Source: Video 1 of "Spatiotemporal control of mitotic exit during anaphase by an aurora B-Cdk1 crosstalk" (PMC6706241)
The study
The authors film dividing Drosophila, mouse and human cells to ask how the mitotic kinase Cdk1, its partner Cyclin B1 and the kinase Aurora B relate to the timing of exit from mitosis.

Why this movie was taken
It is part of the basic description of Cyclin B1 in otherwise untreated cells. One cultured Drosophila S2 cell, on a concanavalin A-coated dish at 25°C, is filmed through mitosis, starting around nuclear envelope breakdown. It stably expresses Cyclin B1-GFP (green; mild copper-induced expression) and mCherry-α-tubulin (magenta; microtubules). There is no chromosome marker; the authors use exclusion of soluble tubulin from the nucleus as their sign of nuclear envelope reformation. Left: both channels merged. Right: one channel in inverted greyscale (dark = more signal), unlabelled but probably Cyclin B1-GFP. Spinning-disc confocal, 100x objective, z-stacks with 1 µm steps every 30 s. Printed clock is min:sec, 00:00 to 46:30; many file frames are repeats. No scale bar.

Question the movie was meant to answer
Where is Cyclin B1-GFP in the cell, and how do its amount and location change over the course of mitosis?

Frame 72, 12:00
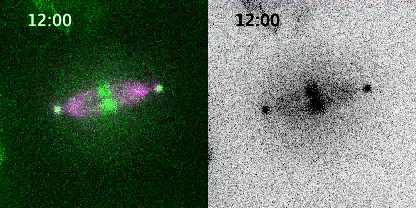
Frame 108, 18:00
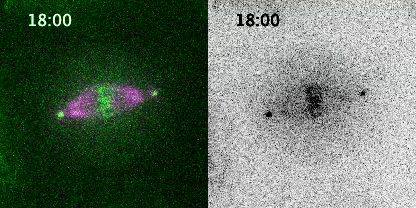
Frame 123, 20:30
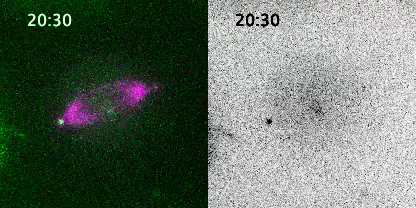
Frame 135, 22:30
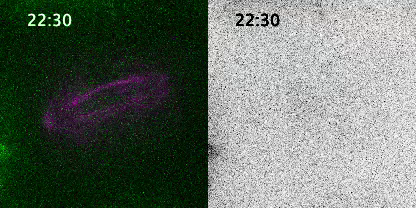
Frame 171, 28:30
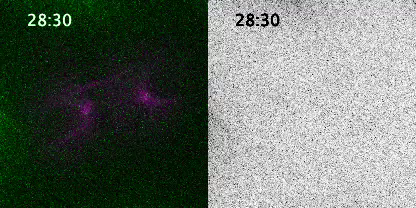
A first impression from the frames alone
Cyclin B1 is still substantial when anaphase appears to begin and keeps falling through spindle elongation. Seen: at 20:00 tubulin draws into polar masses and leaves a tubulin-poor equator while the diffuse pool is still about 60% of its metaphase level (note estimate). About 30% remains at 21:30 as elongation starts, and background is reached by about 24:00. Established: Cyclin B1 is usually described as mostly degraded before anaphase. Inference: destruction continues after sister separation, so anaphase may contain a declining Cdk1 gradient in time that sets the order of later exit events, with nuclear re-formation last. Neighbours that keep their signal argue against general bleaching. The weak point is that anaphase onset is read from tubulin alone.

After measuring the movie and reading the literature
Cyclin B1 destruction continues during chromosome separation
When this one fly cell appears to begin anaphase it still holds about half to three quarters of its Cyclin B1 signal, and it loses the rest over the next three to four minutes, which is what the source paper itself set out to show.

What could not be tested comes first. This cell has no chromosome marker and no proteasome block, so neither sister separation nor the cause of the loss is tested in the movie itself.

A cell leaving mitosis must switch off Cdk1, largely by destroying Cyclin B1. The first reader saw that in this S2 cell much Cyclin B1 remains when the spindle starts to look like anaphase. That is right for this one cell. The diffuse signal is flat in metaphase, slips from about 16 min and then falls steeply: 0.52-0.65 at 20:00, 0.33-0.42 at 21:00, about 0.15 at 22:00, background by 24:00. Tubulin leaves the equator from 19:30-20:00, and the polar masses part from 20:00-20:30. Some loss therefore precedes anaphase and some follows it. Bleaching is unlikely: metaphase slope is under half a percent per minute.

In other movies, 4 of 4 measured cells with marked chromosomes agree: two HeLa, one RPE1 and one follicle cell hold 32-44% at first splitting and go on to background. I claim no wider group from my own counts; the paper's plots add more cells.

The cause is most likely proteasome destruction, from the paper's perturbations. One measurement went against a simple reading. In Video 5, one S2 cell in MG132 kept bright centrosomal spots, but its diffuse signal fell from 82 to 32-43 by sister splitting and to 12-17 by about 41 min. The block may have been partial; the paper's S2 plot under MG132 is of centrosomes only, and its cytoplasmic evidence comes from four RPE1 cells.

That a falling Cdk1 level orders each later event is not shown. Cdk1 inhibition at onset shortens anaphase (15 treated, 16 control cells), which makes Cdk1 a limit on exit timing. I could not time nuclear re-formation here. The interpretation is therefore partly supported: continued loss yes, ordering untested.

None of this is new. It is Video 1's title and the first Results heading, and Fig. 1c plots it. A 2014 paper already states it for human cells, while a 2020 paper describes CCNB1 as degraded before anaphase.

Two side notes: most time intervals printed in Fig. 1a are about twice the movie's clock, and the centrosomal spots reach noise before the diffuse pool in this cell, probably through focus or a known fast loss.

Verdict: real, and the paper's own main point.

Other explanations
1. Photobleaching: about 2% as main cause. Against: metaphase slope within 0.5% per min over 10 min in this cell, then a one-minute half-life; follicle neighbour steady. S2 neighbours at the edge move too much to serve. For: diffuse loss persists in the MG132 cell, though that movie has different sampling.
2. Focus loss, thinning or spreading: about 5% as main cause. For: tubulin dims, spots flicker (right spot 35 at 18:30, 97 at 19:00), diffuse loss in the MG132 cell. Against: larger discs give the same curve, half the loss precedes elongation, 4 of 4 other cells repeat it.
3. Onset misplaced on tubulin, sisters separating only after Cyclin B1 is gone: about 3%. For: no DNA marker here. Against: the paper's A.O. panel, apparently this cell, resembles my 19:30-20:00 frames, and 4 of 4 cells with marked DNA agree.
4. Overexpression raising the fraction left: possible contributor, about 20%. Fraction is higher here (0.5-0.76) than in the endogenous-tag cells (0.32-0.44). Fixed S2 cells stained for endogenous Cyclin B1 show a clearly lower cytoplasmic level in the anaphase cell than in the metaphase cell (1 of each; Fig. 1-S1), which gives no live fraction.

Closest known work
PMC6706241, the source, opened: same movie, same conclusion; nothing is left as new. PMC4197439 (Biol Open 2014), passages opened: Cyclin B1 "continues to be degraded in anaphase because cells enter anaphase with substantial amounts of cyclin B1 remaining (Collin et al., 2013)"; same phenomenon in human cells, five years earlier; differs in organism and in its focus on degrons. PMC7529458 (eLife 2020), passages opened: Cyclin B loss starts ordered dephosphorylation at exit, the same ordering idea in human proteomics; it says CCNB1 is degraded before anaphase onset, so it speaks against stressing an anaphase remainder. PMC11445581 (EMBO J 2024), abstract only, not opened: rapid Cyclin B1 degradation by a localised APC/C.

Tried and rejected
Bleaching, background drift and region choice, tested with three disc sizes and three backgrounds. Left-edge neighbour as bleaching control: it moves in and out. Timing nuclear re-formation from tubulin exclusion: not clear enough, so "re-formation last" was not measured. Pixel-matching Fig. 1a: figure files not in the sandbox, so the match is by eye. A check failed part-way and was rerun as a check. Video 5 was first judged by eye as a clean stabilisation; measuring it showed that only the centrosomal part persists, so I narrowed that claim; its spot finder takes the two brightest spots in a fixed window, can miss one centrosome, and the diffuse disc does not follow the cell. The fixed discs in Videos 2-4 have the same limit.

